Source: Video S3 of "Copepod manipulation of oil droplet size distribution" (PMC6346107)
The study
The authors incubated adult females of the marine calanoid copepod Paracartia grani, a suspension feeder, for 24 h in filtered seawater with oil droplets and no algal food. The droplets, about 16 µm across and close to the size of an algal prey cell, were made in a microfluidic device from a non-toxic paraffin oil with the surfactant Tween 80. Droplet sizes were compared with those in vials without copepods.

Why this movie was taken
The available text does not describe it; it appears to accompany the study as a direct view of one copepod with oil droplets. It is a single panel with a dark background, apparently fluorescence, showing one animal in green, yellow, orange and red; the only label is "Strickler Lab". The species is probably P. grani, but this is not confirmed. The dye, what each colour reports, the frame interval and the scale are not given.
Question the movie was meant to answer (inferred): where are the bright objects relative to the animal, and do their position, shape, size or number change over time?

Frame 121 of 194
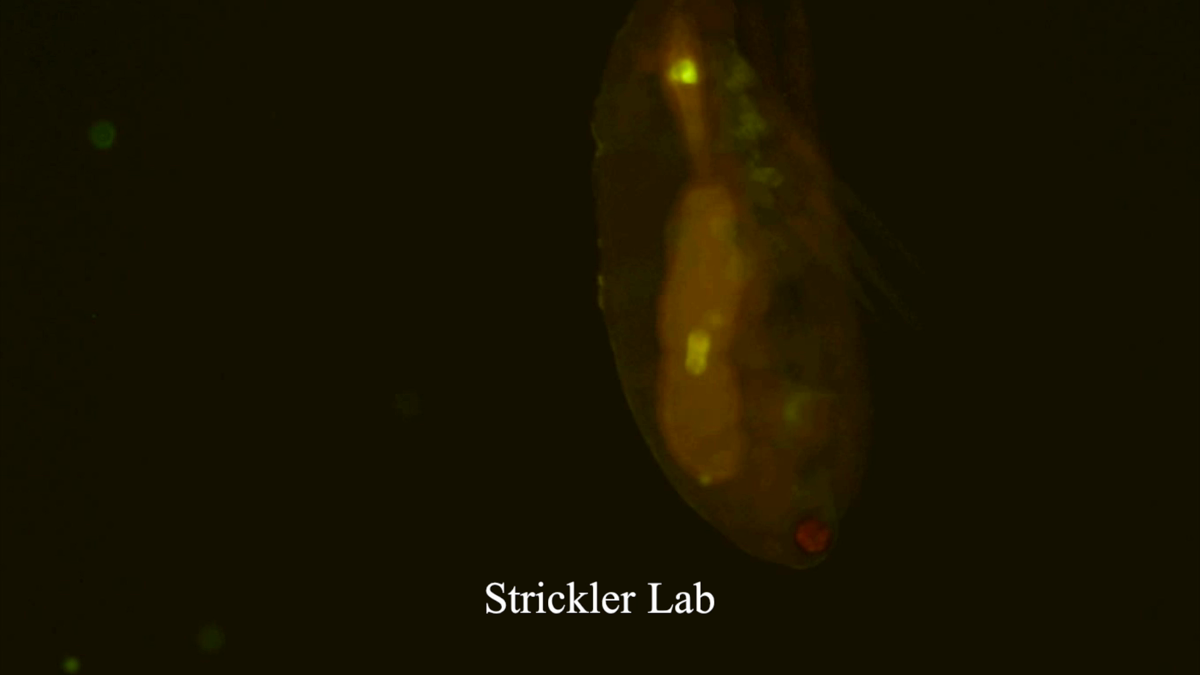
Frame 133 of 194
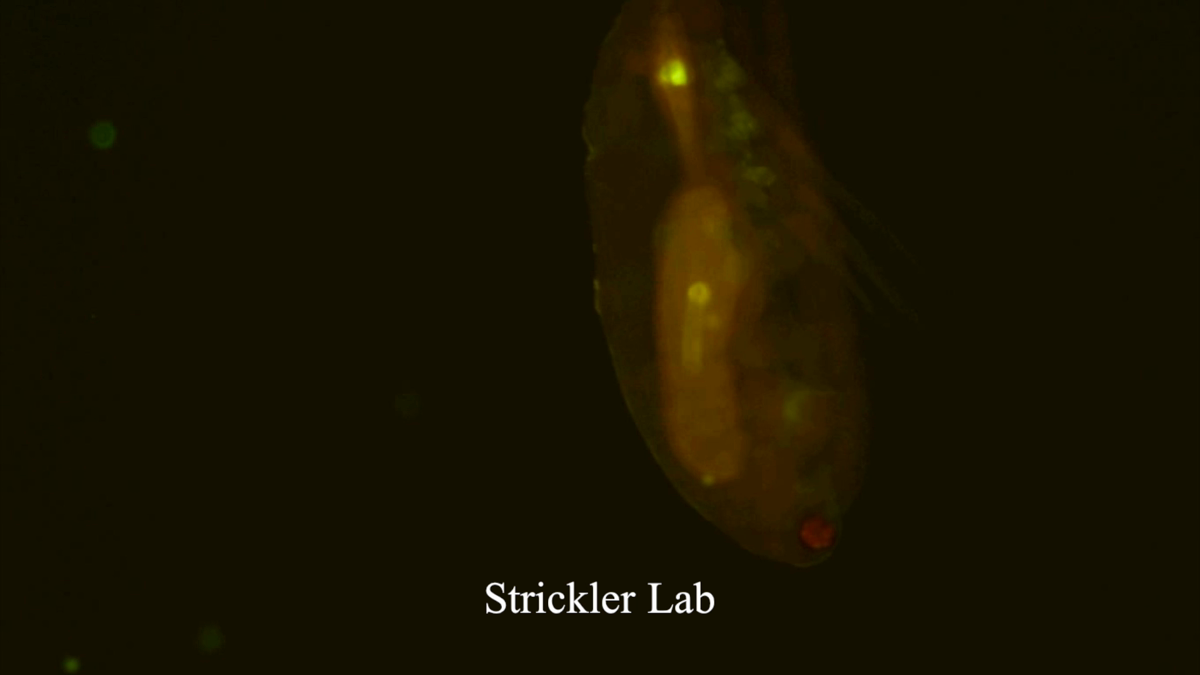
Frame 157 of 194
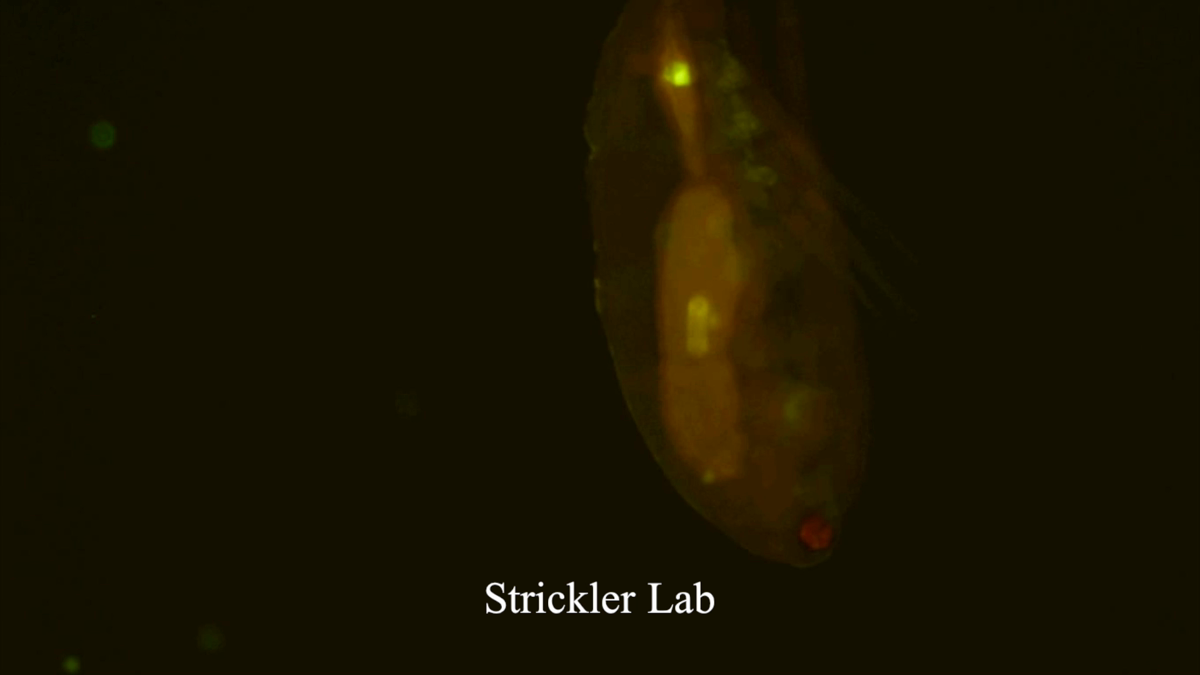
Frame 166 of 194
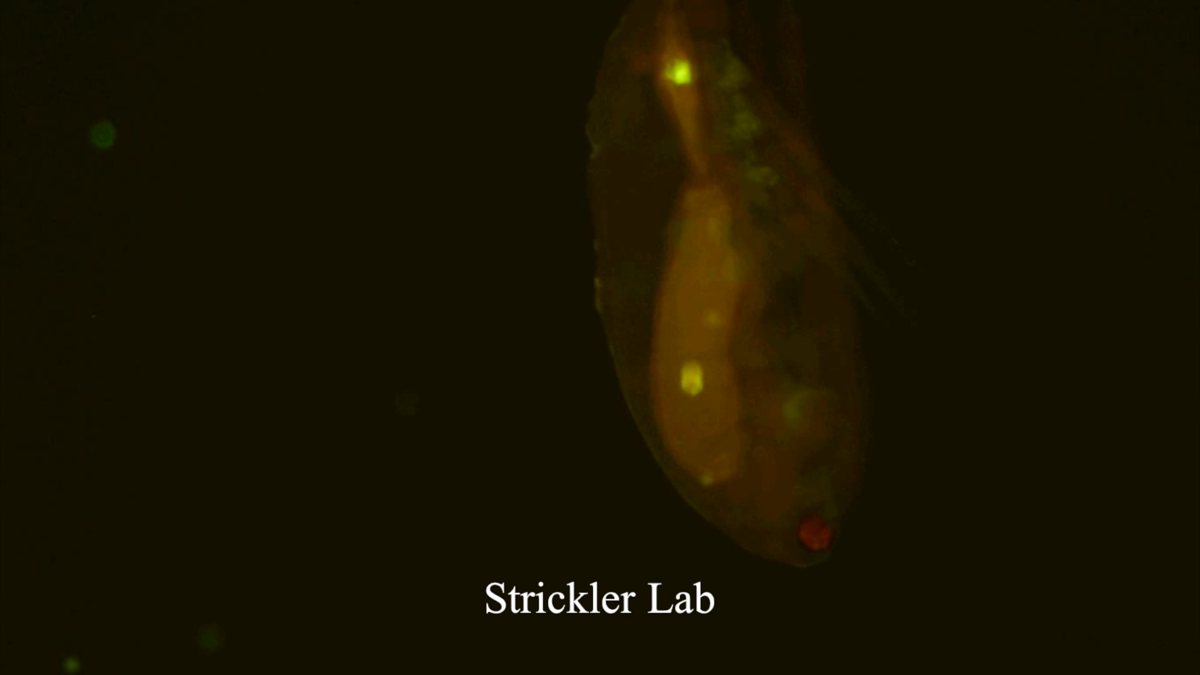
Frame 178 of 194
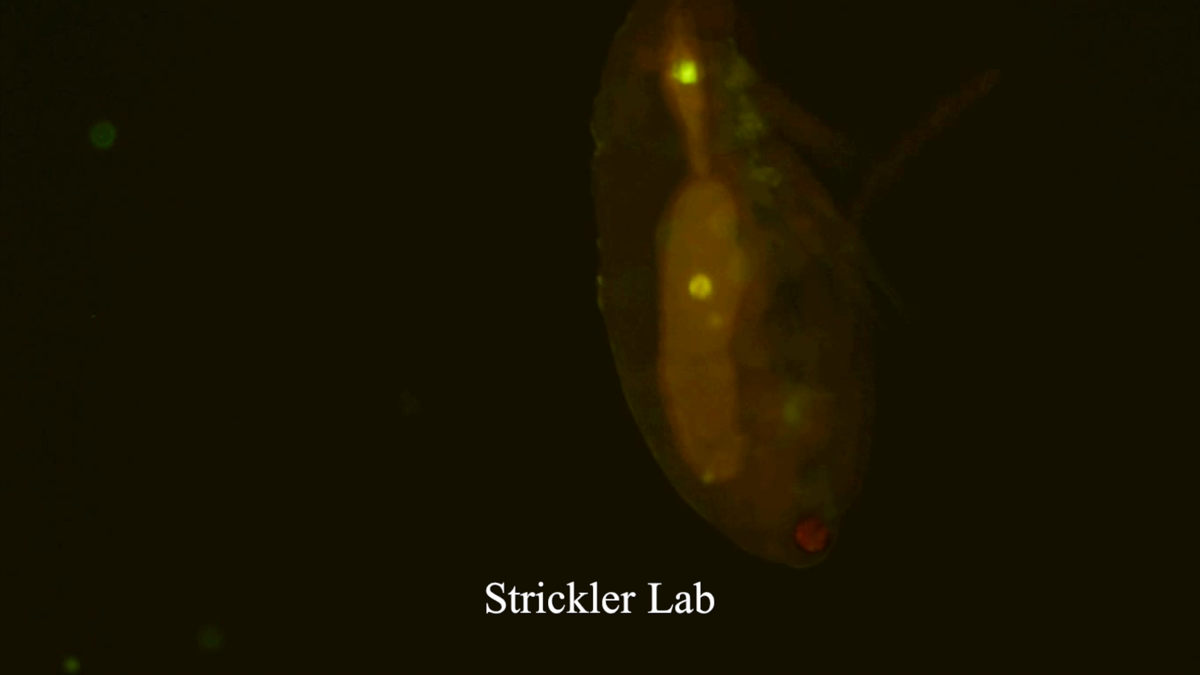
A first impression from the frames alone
Glow in the posterior gut extends headward while the junction stays narrow and no droplet passes. Seen: the thin stretch just tailward of the midgut is dim early (frames 1-44, 106-121) and more continuously bright later (frames 154-193), while the tissue beside it does not obviously brighten. Inference: posterior contents may reflux toward the midgut, midgut fluid may leak past a narrow junction that holds back droplets, or body rotation may bring that stretch into better view. Retrograde movement or selective passage of fluid would matter for how long oil stays in the gut.

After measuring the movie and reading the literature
Copepod's narrow rear gut brightens near its junction
In one copepod holding stained oil, the narrow rear part of the gut becomes roughly a third to a half brighter late in the clip, probably because ordinary gut movements shuffle its contents, but one event cannot show which way they moved.

What cannot be settled from this clip comes first: where the extra signal came from, which way it moved, whether it lies in the lumen or the wall, and whether it happens in other animals. It is one event in one copepod.

The animal, a Paracartia grani with Nile-red-stained oil in its gut (caption), has a wide, constantly deforming midgut that narrows tailward into a thin tube leading to a bright pair. The reader saw this tube brighten late. That is right. The file holds 65 separate exposures, each shown three times. Near the junction all 8 of the last 8 exposures are brighter than all of the first 45 (30.5 or more against 24.7 or less). The rise covers the headward four fifths; the fifth beside the pair shows none. It holds against either flank alone and when exposures of matched pose are compared, 3 of 3, though one comparison gives about half the rise. Better focus would raise the peak but not the sum across the tube, and the sum rises by a third.

Some measurements count against a pure change of content. Pose terms absorb about a third of the step, landmarks drift by a few pixels, the tube narrows slightly and the right flank brightens a little. A slight roll may contribute. Acartia midgut cells also glow orange without stain, so part of the signal may be wall.

'Extends headward' goes further than the data. Brightening begins mid-tube, then appears headward and tailward within about seven exposures, with the tenth next to the midgut last. That speaks against simple leakage from the midgut, yet is no tail-to-head wave. The pair end and the midgut both lose signal, mostly before the jump. Sieving is untested: the droplet never comes within 103 pixels of the junction.

The best-supported reading is ordinary mixing of gut contents, at about 55%. In S2 the posterior limb narrows and refills, but on average it dims, so the sustained rise repeats in 0 of 1 usable movie. The nearest paper I opened describes forward and backward movement of dyed gut fluid in two other calanoids. What is left as new is a measured time course of one such event, of unknown direction.

The source paper, now read to its end with its supplement and all main figures, says nothing of it. Recording through defecation with two tracers and a second view would decide direction.

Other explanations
1. Reflux from the tail end (15%, inside the 55%). For: tube end by the pair falls 53.9 to 43.4, pair 100,740 to 92,769, 0.9-1 brightens last. Against: order is not tail-to-head (0.2-0.3 follows 0.5-0.9); 0-0.2 never brightens; the pair's loss mostly precedes the jump.
2. Midgut fluid leaking tailward (10%, inside the 55%). For: midgut sum falls 780,485 to 665,925; separate bump near 0.8. Against: the tenth next to the midgut is last; most midgut loss is over by exposure 35; the sum depends on a threshold.
Droplet sieving at the junction: not tested, 0 approaches within 103 px in 65 exposures.
3. Roll or viewing depth (20%). For: pose terms take 2.6 of 8.5 counts; blob-to-pair offsets drift 7 and 4 px; width falls 22 to 20 px, nearby tissue sharpness drifts; right flank rises. Against: matched-pose rise, sum up by a third, body width and pair-eye distance stable.
4. Change in the wall, or its stain or own light (20%). For: the tube narrows as it brightens; unstained Acartia midgut B cells emit orange light near 584 nm. Against: narrowing alone should not raise the sum, which rose 34-37% in the best-matched pair.
5. Gain, bleaching, coding artefact or other (5%). Whole-frame means and midgut fall rather than rise; visible compression blocks are present.

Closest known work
NEAREST: PMC6603195 (opened, passages), two calanoids, dyed gut fluid carried by 'peristaltic contractions and forward and backward movements' and then excreted. Same: two-way movement of gut contents in live calanoids. Different: other species, by eye, soluble dye. Left as new: an intensity-time profile of one brightening event in the posterior limb of P. grani, with direction unresolved. It cites Fox 1952 on anal and oral water intake, not opened.
PMC5957050 (opened, passages): constrictions along the Oithona midgut, proposed to shape and move pellets. Same: constricted midgut. Different: stained specimens, no time course.
PMC4078238 (opened, passages): oil droplets inside guts and pellets of Acartia and others. Same: oil in gut. Different: still images.
PMC13262048 (opened, passages): live Acartia, soot, emission changes along the gut and orange B cells. Same: fluorescence along the posterior gut. Different: spatial, not temporal.
PMC9492717 (abstract only): reciprocating intestinal flow in C. elegans.

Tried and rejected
Posture as the sole cause: rise remains in 3 of 3 matched comparisons, though smaller in one. Focus as the sole cause: sum and blur test. Bleaching: wrong sign. Right-flank contamination: rise holds against each flank alone. Coupling to midgut contractions: same-exposure correlations of junction signal with droplet position and junction height -0.43 and -0.44, lag +1 +0.35 and +0.38; the midgut is undersampled and junction height enters the measure, so no conclusion. Mass balance: tube gain about 12,000, pair loss about 8,000, midgut loss about 115,000 and threshold-dependent; source cannot be assigned. First straightening script crashed and was rerun. Seven searches aimed at gut reflux or motility gave no copepod reflux paper by title or abstract; older zoology is poorly covered there. S3 has no time stamp; S2's shows about 0.86 s per exposure, which I have not assumed for S3.

